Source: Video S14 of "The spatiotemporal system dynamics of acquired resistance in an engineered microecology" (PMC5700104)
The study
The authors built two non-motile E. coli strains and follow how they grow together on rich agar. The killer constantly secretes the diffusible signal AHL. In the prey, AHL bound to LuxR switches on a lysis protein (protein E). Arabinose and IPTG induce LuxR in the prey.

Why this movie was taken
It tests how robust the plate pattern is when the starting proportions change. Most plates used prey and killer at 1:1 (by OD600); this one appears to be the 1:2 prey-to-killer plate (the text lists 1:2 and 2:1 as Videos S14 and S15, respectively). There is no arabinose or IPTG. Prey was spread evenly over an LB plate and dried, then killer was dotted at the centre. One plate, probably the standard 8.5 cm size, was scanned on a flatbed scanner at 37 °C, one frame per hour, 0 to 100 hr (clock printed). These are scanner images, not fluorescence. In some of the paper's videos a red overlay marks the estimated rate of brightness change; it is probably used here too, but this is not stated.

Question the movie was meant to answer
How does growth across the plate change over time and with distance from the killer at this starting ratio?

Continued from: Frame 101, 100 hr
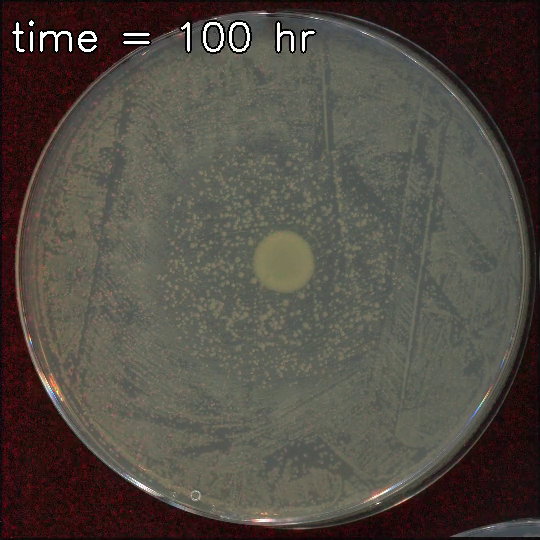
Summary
Killer cells secrete AHL, which diffuses through agar to non-motile prey; with LuxR it switches on lysis protein E. Without inducer, leaky LuxR probably suffices. The killer became visible by 8 hr and the prey lawn from 10-14 hr, with prey beside the killer suppressed by 14 hr. A broad slowdown at 15-18 hr partly reversed about 2 cm out by 20 hr, but a near-silent zone then widened and stalled about 2.2 cm from the killer's centre by 29 hr. The outer lawn ran down from 25 to 32 hr, leaving a growing ring at the zone's border. From 32 to 38 hr the ring and outer lawn lost roughly a tenth of their brightness, from the border outward. Discrete colonies, probably escapees, appeared inside the zone from 23-25 hr, multiplied to hundreds by 45 hr, and stopped by 52-64 hr as nutrients probably ran out. The outer lawn slowly brightened again, by about a third from 50 to 90 hr, then held to 100 hr. The killer widened slowly from about 8.3 to 10 mm, mostly before 58 hr.

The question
Partly answered. For this plate, the dependence on time and distance is clear. At 16 hr, prey slow around the killer while outer prey grow; at 25 hr, net growth has nearly ceased within about 2 cm, apart from specks, and continues beyond. By 58 hr fast growth has stopped everywhere, leaving colonies in a sparse zone inside a fuller lawn, which later thickens slowly. The plate of Video S15, listed as the opposite ratio (2:1), repeats this sequence: a zone stalling near 2.0 cm, inner colonies, and lawn darkening at about 30-36 hr. The pattern therefore looks robust across these two ratios, one plate each. The prey-only lawn (Video S5) has no central zone, so the killer is needed. Uneven seeding blurs the boundary, lysis is not seen directly, and without a killer lacking AHL, nutrient competition remains possible.

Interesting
1. Hundreds of colonies arise in the zone, first near the killer, where AHL should be highest. They could be prey mutants lacking working LuxR or protein E, persisters, or stray killer cells. Colonies also arise on induced prey given AHL without killer (Video S2), so prey survivors are plausible, but there they lie mostly far from the AHL. Leftover nutrients may set the order here. Pick colonies, sequence the circuit, and retest with AHL.

2. The established lawn darkens outward from the zone at 32-38 hr. The overlay lights up on this loss as it does on growth, so it must be read against the scan. AHL-driven lysis of part of the lawn is my favoured reading, with moderate confidence: the two-strain plates of Videos S4 and S15 also darken, whereas the prey-only lawn shows only a weaker dip near 65-72 hr. Shrinking of starved cells is the alternative. Count viable cells and released DNA across the front, and repeat with a killer lacking AHL synthesis.

3. The outer lawn then brightens for two days as small foci strengthen, which the prey-only lawn does not. Survivors feeding on lysate could explain it; slow optical change cannot be excluded. Sample the foci and test their AHL sensitivity.

